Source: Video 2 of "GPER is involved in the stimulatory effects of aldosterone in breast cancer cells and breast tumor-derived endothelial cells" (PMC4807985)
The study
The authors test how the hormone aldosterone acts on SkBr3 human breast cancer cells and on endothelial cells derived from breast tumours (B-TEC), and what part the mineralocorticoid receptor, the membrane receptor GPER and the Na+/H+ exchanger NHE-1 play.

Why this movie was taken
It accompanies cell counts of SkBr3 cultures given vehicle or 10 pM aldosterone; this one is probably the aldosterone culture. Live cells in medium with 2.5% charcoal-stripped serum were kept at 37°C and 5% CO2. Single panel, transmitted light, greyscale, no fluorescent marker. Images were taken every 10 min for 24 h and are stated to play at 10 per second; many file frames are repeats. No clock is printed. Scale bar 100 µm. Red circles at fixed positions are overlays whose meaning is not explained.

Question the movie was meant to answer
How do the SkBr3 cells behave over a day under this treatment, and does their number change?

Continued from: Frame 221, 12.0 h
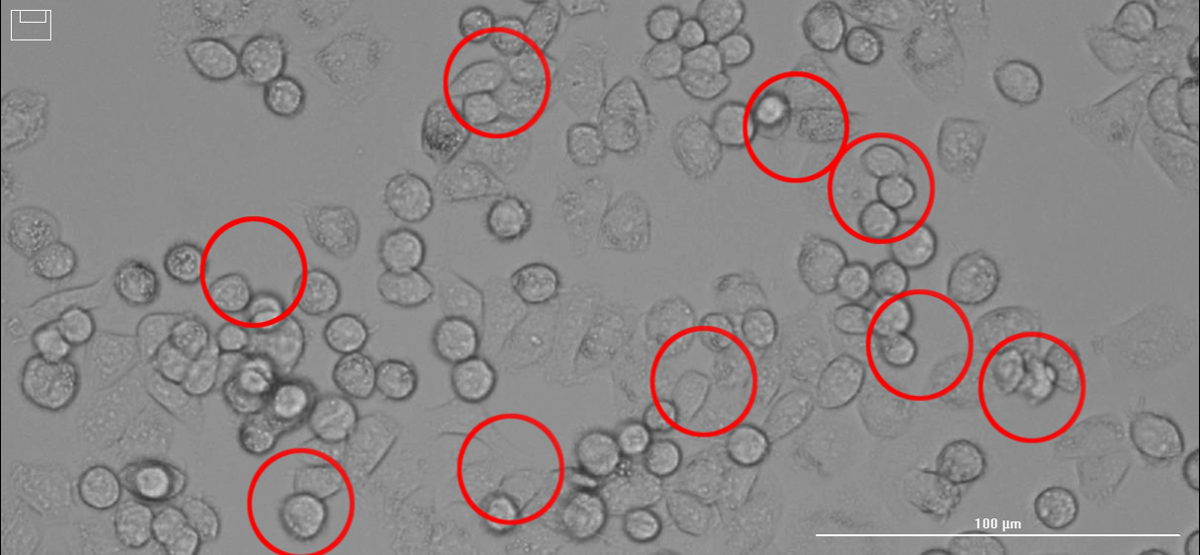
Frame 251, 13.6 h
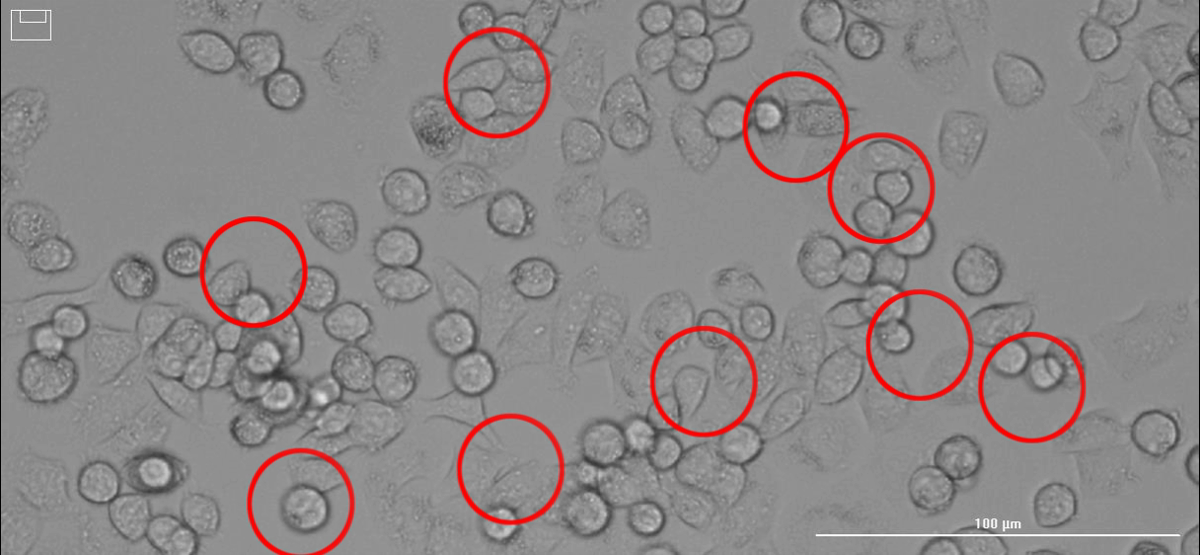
Two more SkBr3 cells probably complete division. The rightmost-circle cell stays lobed through 12.5 h, but two smooth round bodies, each about 9 µm wide, replace it by 13.1 h and persist. That corrects my reading of its long rounded phase as merely fluctuating adhesion, though weak adhesion may still have preceded mitosis.

On the right flank of the left cluster, the banded cell loses its band by 12.5 h while still round, then gives way to irregular bodies with vesicles by 13.1 h. By 13.6 h the vesicles have largely gone, leaving a compact bright body and a flatter, elongated one. This supports metaphase followed by blebbing cytokinesis, although the unequal pair needs further following. The flat cell beside it thickens into an oval.

In the left circle, a round cell respreads to a point, while a flat granular cell at lower right rounds up. The lower-left sphere and the dark cell remain undivided.

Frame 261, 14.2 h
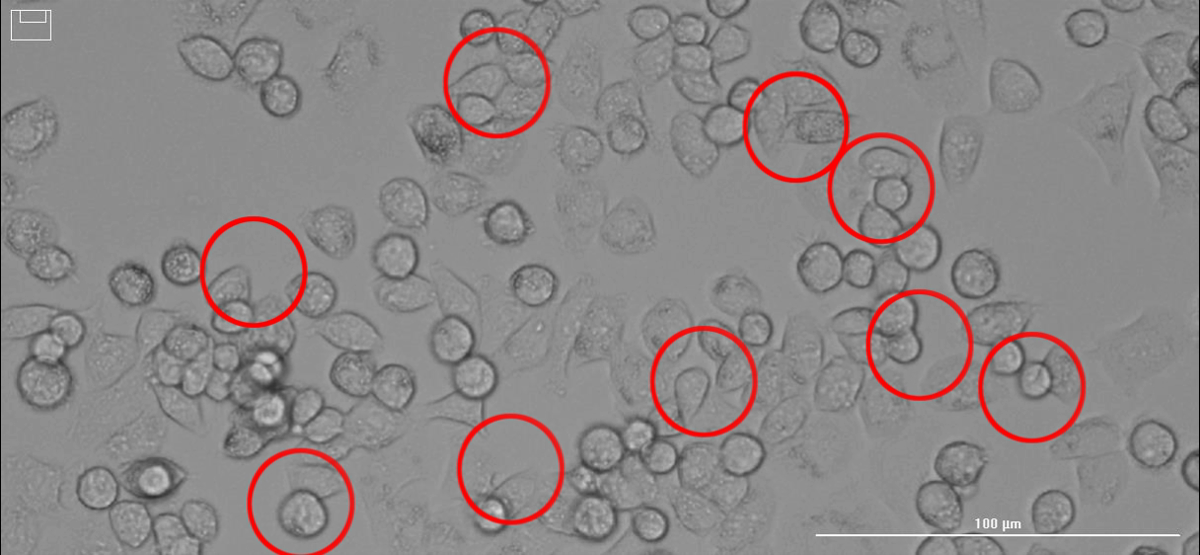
The division on the right flank of the left cluster now looks complete. The unequal compact and elongated bodies have become two smooth oval cells of similar size, each about 9 µm wide, with only a small bright bleb left beside them. Their earlier inequality was therefore probably a passing effect of blebbing and overlap, and the sequence of band, vesicles and matched pair supports cytokinesis.

A cell is probably lost in the upper-right circle: the bright, loosely resting body that had sat on a flat cell there since the early division is gone, leaving only the flat cell. It probably drifted off, since no fragments remain.

Just above the new pair, an oval SkBr3 cell flattens into a spindle about 17 µm long with pointed ends, presumably as new substrate adhesions let its cortex spread. On top of the cluster, a bright round cell becomes two-lobed; it may be dividing, but loose cells shift and overlap here.

The rightmost-circle division holds. The lower-left sphere is still undivided about two hours after rounding, which remains compatible with mitosis or weak adhesion. The dark cell stays broad and flattened, so it is attached and probably alive.

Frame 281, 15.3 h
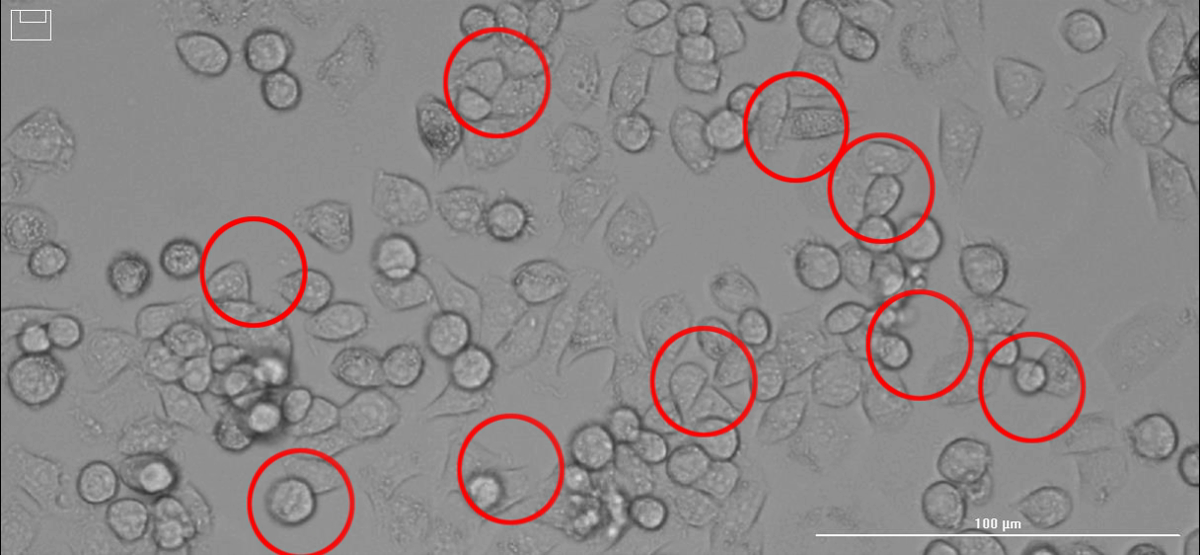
Respreading dominates this interval, while two SkBr3 cells enter a violent blebbing phase. In the lower middle chain, a textured round cell about 13 µm across gives way by 14.7 h to bright vesicles, which form a broad heap by 15.3 h. In the lower left of the right-hand circles, the upper cell of a touching pair becomes irregular at 14.7 h and is replaced by small bright bodies at 15.3 h. Earlier heaps here resolved into daughters, so cytokinesis is the likelier course for both, but apoptosis stays open.

The lower-left sphere now shows a pale band across its middle, clear from 14.7 h and probably a metaphase plate seen edge-on. Mitosis therefore explains its three rounded hours better than weak adhesion.

The left-circle cell becomes angular, and a round central cell flattens to a lens, presumably as contacts form. The spindle beside the cluster shortens to an oval, so its spreading was transient. The two-lobed body on the cluster yields no clear daughters; its loose cells mainly shifted.

The dark cell narrows from its broad, flat form to a pointed shape, remodelling its adhesion like its neighbours.

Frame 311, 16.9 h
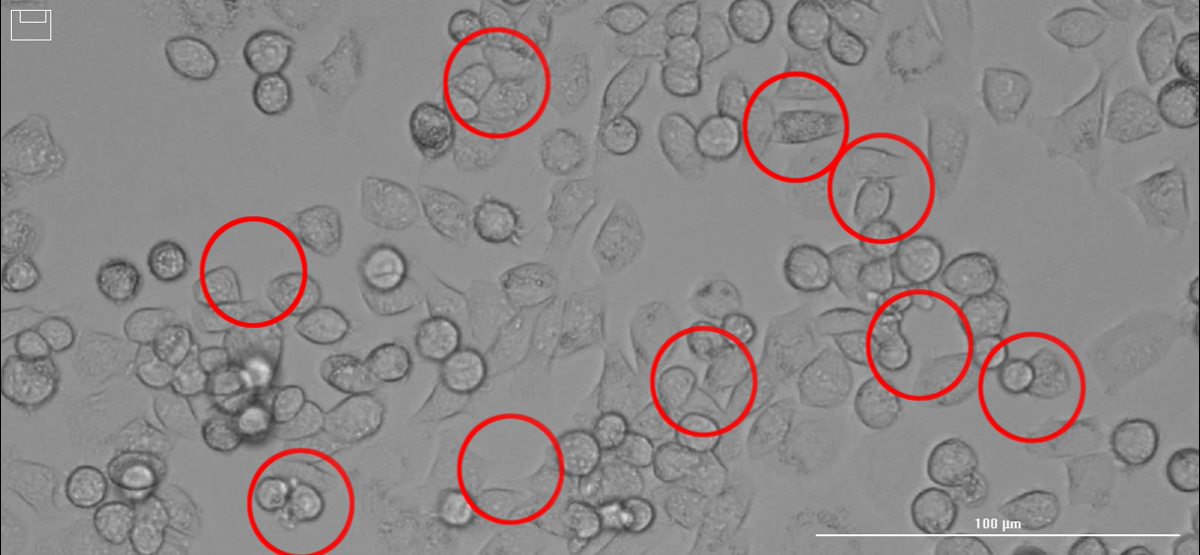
The lower-left SkBr3 sphere now divides, which settles its rounding as mitosis. After the banded stage it broadens into two lobes with a cleft between them by 16.4 h and becomes two bodies with small blebs at their junction by 16.9 h, the one place in this movie where a furrow is caught. Rounding to furrow takes about 4.4 h on this time scale. A persistent spindle checkpoint, perhaps from slow chromosome attachment, could account for that, although the image interval is too uncertain to call it prolonged with confidence.

In the lower middle chain, the vesicle heap contracts to a smooth round cell with one bright body beside it, next to a right-hand neighbour that was already there. One parent is thus replaced by two bodies, which fits cytokinesis. In the lower left of the right-hand circles, the bright bodies become a lumpy cell above the round partner and a smaller elongated body above that, weakening the fragmentation reading.

At upper right, a round cell flattens into a pointed lens, while a thin cell below the right-hand circles rounds up. The dark cell also rounds again, so its pointed shape was transient. A bright cell drifts out of the lower circle, probably poorly attached.

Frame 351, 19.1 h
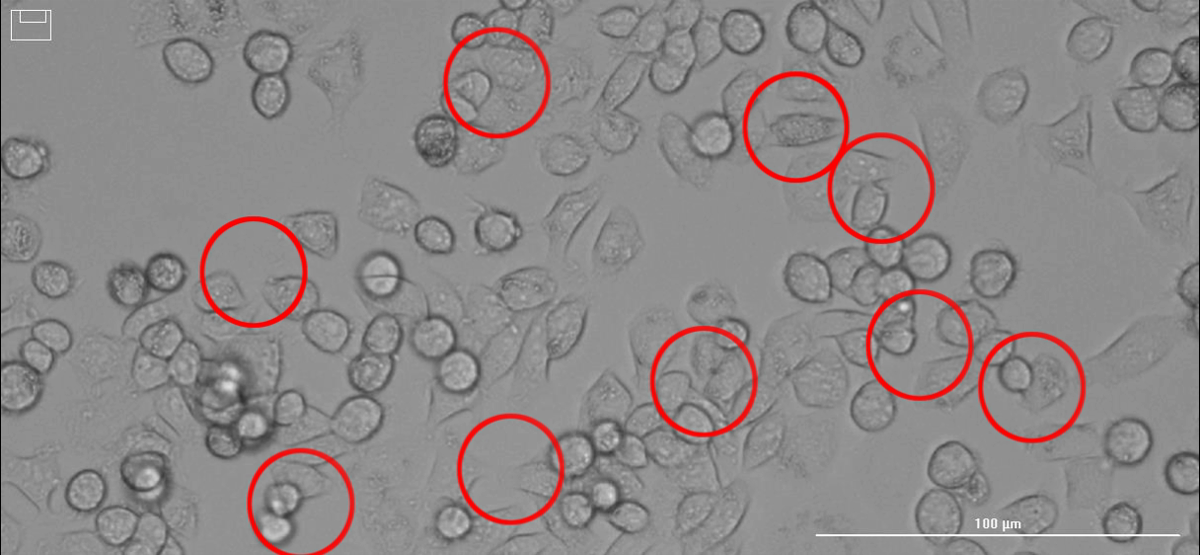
The lower-left SkBr3 division holds. Its two daughters bleb until about 18 h, shift so that one lies beside the other, and by 18.5 to 19.1 h are two compact, refractile bodies about 8 µm wide. They can be followed in every image from the furrow onward, so they are poorly attached sisters rather than debris. In the lower middle chain, the bright remnant becomes a smooth round body by 18 h and persists beside its round sister, so that heap also ended as two cells.

Rounding otherwise outpaces spreading. A flat granular cell at the left edge draws in to a sphere over about two hours, an elongated cell left of centre rounds beside a spiky neighbour, and a polygonal cell at upper right becomes oval. These may be mitotic entries or weakened adhesion; none has divided.

Two dark round cells beside the left circle slide into contact, making a pair without division. The dark cell by the upper circle remains undivided.

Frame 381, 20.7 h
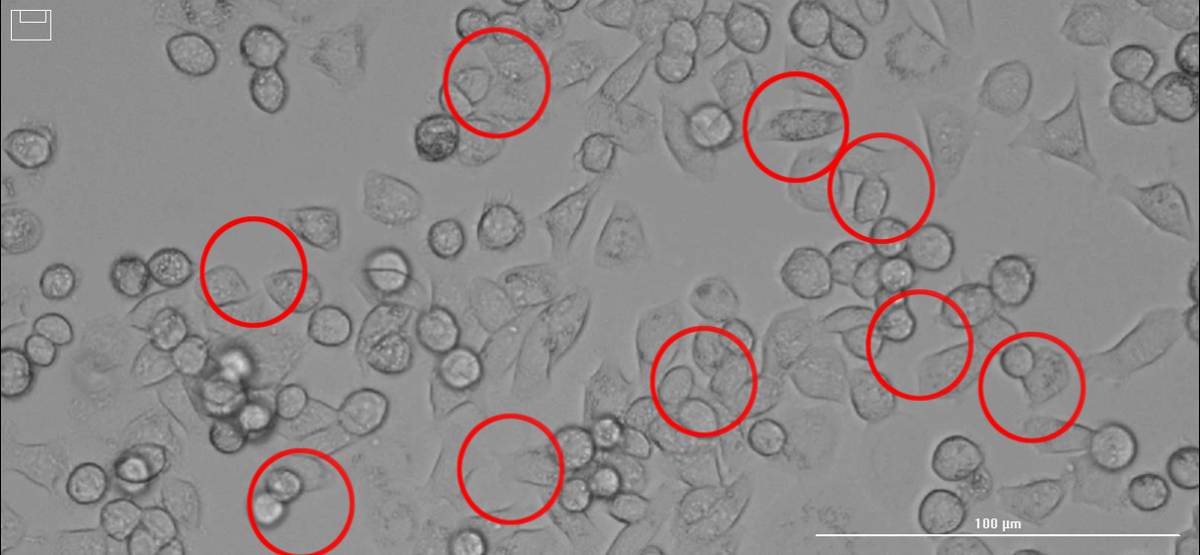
Several SkBr3 cells regain adhesion in this interval without any clear new daughter pair, so shape change again outpaces division. The touching round cells to the right of the left cluster begin deforming by 19.6 h, then broaden and lose edge contrast, probably as substrate contacts let their cortex relax. A round cell below the right-hand circles also becomes flatter and angular.

Adhesion weakens elsewhere. To the right of the central circle, a flat cell becomes a round one about 10 µm wide between 19.6 and 20.2 h, possibly entering mitosis. Near the upper middle, a thin oval cell contracts between the images at 20.2 and 20.7 h into a small, spiky body displaced to one side. The spikes could be retraction fibres, but detachment or early death is possible.

The line across the large sphere near the left circle extends beyond it, so it is probably an underlying cell edge rather than a metaphase plate. The lower-left daughters persist as compact cells; the dark cell remains undivided.

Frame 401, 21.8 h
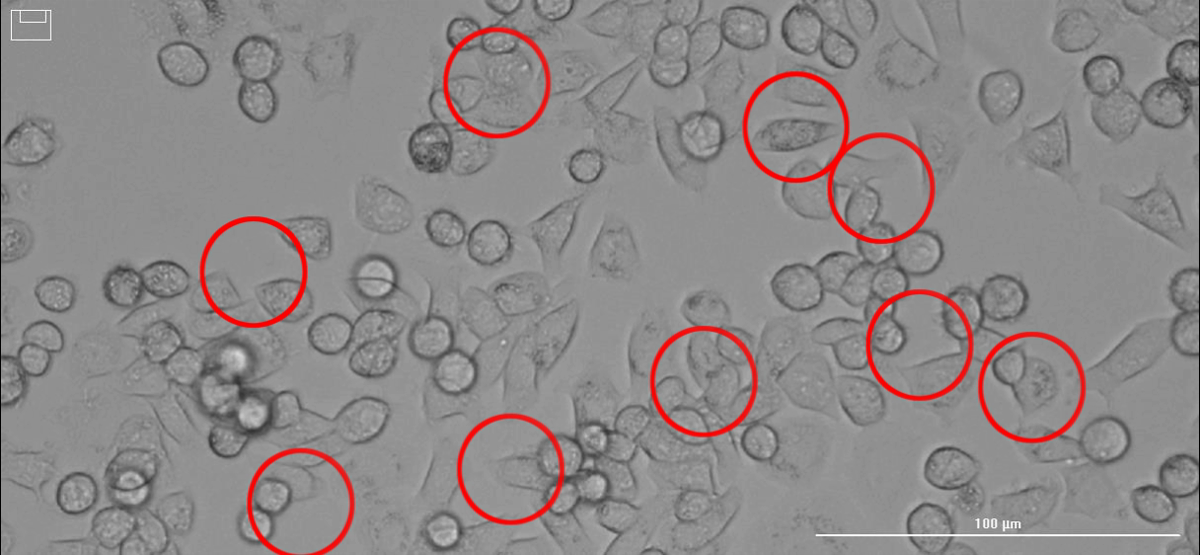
The SkBr3 cells keep remodelling their adhesions, with no clear new division. At the far right, a flat cell first raises a pointed projection and then broadens its left-facing end, while its triangular neighbour's long upper point shortens. Probably actin-driven protrusion and actomyosin retraction are reshaping both, with little net travel beyond the field's drift.

The spiky, contracted body near the upper middle becomes a smooth round cell about 10 µm wide by 21.3 h and stays intact, so the early death I had considered now looks unlikely. Its spikes were probably retraction fibres. Whether it will divide is unclear.

At the upper right, one of two touching cells flattens while the other rounds. A rounded granular cell at the left edge flattens again, favouring fluctuating adhesion over mitosis. The lower-left bodies become smoother and less refractile, supporting living daughters. The large sphere shifts relative to the line across it, confirming an underlying cell edge. The dark cell remains undivided.

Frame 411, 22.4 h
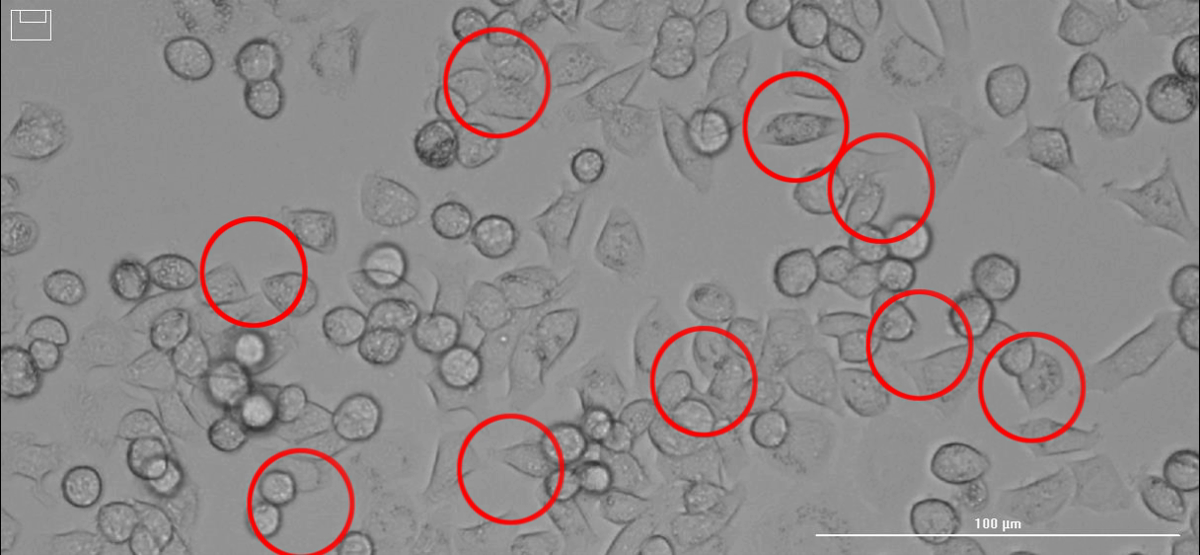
Adhesion keeps changing without a clear new division. To the right of the left cluster, an SkBr3 cell tapered toward its thin neighbour draws in that end and becomes a sphere about 12–13 µm across. It may be entering mitosis, when cells typically dismantle adhesions and stiffen their cortex, but it shows no plate or furrow, and rounding here has often reversed. At the cluster's lower-left, a flatter cell also seems to round up beneath a bright, loosely resting one.

Other cells gain contact: the granular cell at the left edge broadens into an angular shape, supporting fluctuating adhesion, and two round cells on the cluster's left flank become oval and teardrop-shaped.

Two loose cells leave the field. Below the rightmost circle, a round cell about 12–13 µm wide, already shifting against its thin neighbours at 21.8 h, is gone; the thin cells in its place were there before, so it detached rather than flattened. The bright cell that had drifted from the lower circle also disappears. Detachment is not proof of death. The large sphere, the dark cell and the round cell right of the central circle remain undivided.

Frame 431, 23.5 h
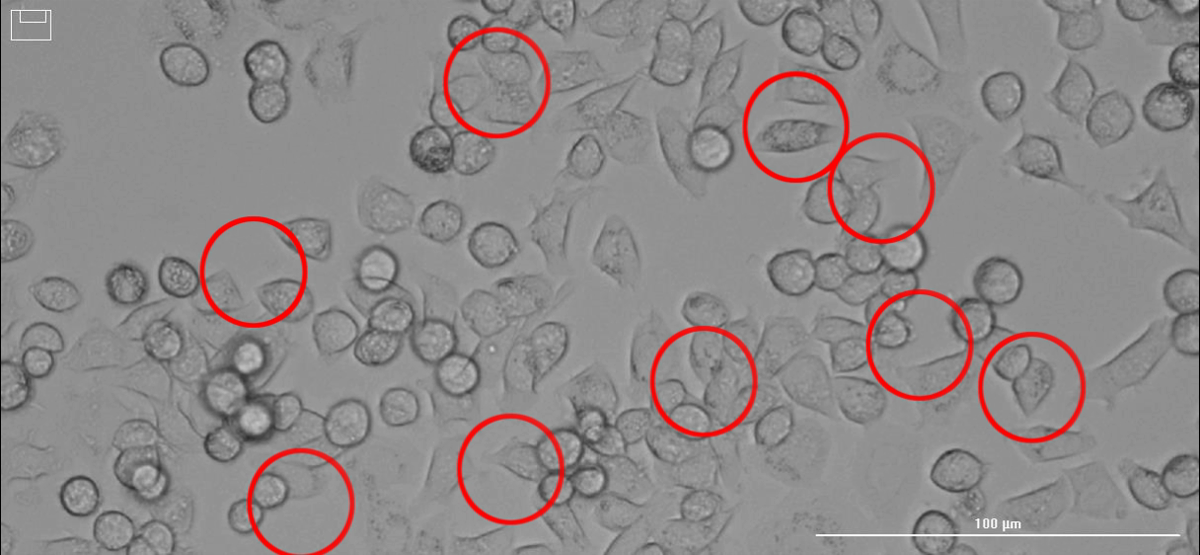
Adhesion still dominates over division, and the culture gains a cell here by settling rather than mitosis. To the right of the left cluster, an SkBr3 cell about 10 µm wide appears on bare substrate by 22.9 h with no parent there, then loses edge contrast and becomes slightly angular by 23.5 h, probably making its first contacts. Weakly attached cells can therefore leave one place and survive in another, so local loss need not mean death.

The upper-middle cell that had contracted and rounded now broadens into a textured teardrop, and the round cell right of the central circle becomes oval and tapered. Neither divided, so their rounding was reversible detachment rather than mitosis. The two dark cells beside the left circle separate again, confirming a chance pair.

The large sphere and the dark cell remain undivided. Over the day, probable divisions outnumber clear deaths, suggesting local growth, but without the control this cannot be credited to aldosterone.

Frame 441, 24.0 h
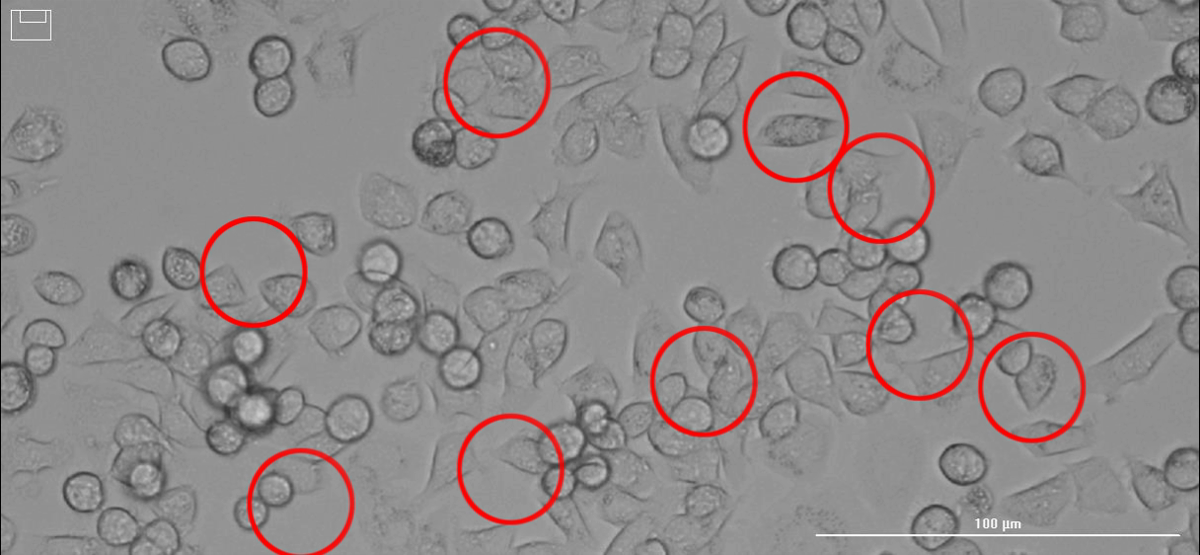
SkBr3 cells spend the last half hour spreading, with no clear new division or death. The cell that recently settled to the right of the left cluster is securing its foothold: its sharp round outline fades into a thin, ragged, slightly angular one. This supports living reattachment, probably with integrin contacts forming as actin pushes the edge outward. Between the left and upper circles, a round cell likewise flattens and grows blunt corners, while the upper-middle teardrop thins further and two touching cells at the upper right become more angular. Such rapid flattening confirms that roundness alone is a poor marker of mitosis here.

The cell beside the cluster that rounded by 22.4 h stays spherical without a plate or furrow, so mitotic delay and weak adhesion both remain possible. The large sphere is also undivided. The dark cell ends the day intact and undivided; having flattened, pointed and rounded in turn, it is most simply a living, granule-rich cell that did not divide, though arrest is possible. The day's likely net growth therefore comes from some cells cycling while others only remodel adhesion; aldosterone's contribution cannot be judged from this culture alone.

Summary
SkBr3 cell number reflects the balance of division and loss, while changing adhesion alters cell shape without changing number. The subconfluent culture began with many rounded, weakly attached cells. A chain cell divided by 1.6 h, five more by 2.7 h, one at 3.3 h and three by 4.9 h. Later divisions resolved at about 8.7, 12.0, 13.1 and 14.2 h, and three more began between 14.7 and 16.9 h, the right-hand one being less certain. That makes about 17 probable divisions. Dividing cells rounded, two or more showed a plate-like band, many blebbed violently, and one body gave way to two; actomyosin presumably drove the furrow, caught once at 16.4 h in the lower-left circle. Many daughters stayed round for hours before respreading. After about 17 h, reversible rounding, spreading, drifting and one reattachment dominated, without a clear new pair. No death was confirmed, though several loose cells left. Cell-covered area rose from about 60 to 65% of the field.

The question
The cells stay mostly local, repeatedly change adhesion, and divide more often than they clearly die, so number probably rises. The best evidence is the new pairs at 2.7 h, the smooth daughters at 12.0 h, and the lower-left sequence of sphere, band, cleft and two cells. All nine circles enclose a division, so they probably mark dividing cells, though about eight divisions lie outside them. The paper's other SkBr3 movie, probably the vehicle control, has no circles, shows no clear division in its 40 images, and its covered area goes from about 50 to 47%. That contrast suits a growth effect and suggests this is the aldosterone culture, but it is one field each, started at different density, and neither is labelled. No full count was made. Nothing here reports MR, GPER or NHE-1.

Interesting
First, blebbing heaps repeatedly ended as two smooth cells. In this culture violent blebbing more often meant cytokinesis than apoptosis, so a death count from single images would mislead. I am fairly sure. Membrane and caspase reporters would test it.

Second, some cells seemed to stay rounded two to over four hours before dividing. The file holds only 45 distinct images, one per 33 min if it spans 24 h. At the stated 10 min interval they would cover about 7.3 h, and these mitoses would take 40 to 80 min, which is ordinary. Mitotic delay is therefore unproven; a printed clock or histone reporter would settle it.

Third, one dark, coarsely textured cell stayed undivided while flattening, pointing and rounding again. It is probably alive and simply not cycling; similar dark cells appear in the other SkBr3 movie. I am unsure of its state; a cell-cycle reporter and viability dye would help. Divisions also became scarce after about 17 h; low serum or chance could explain that.

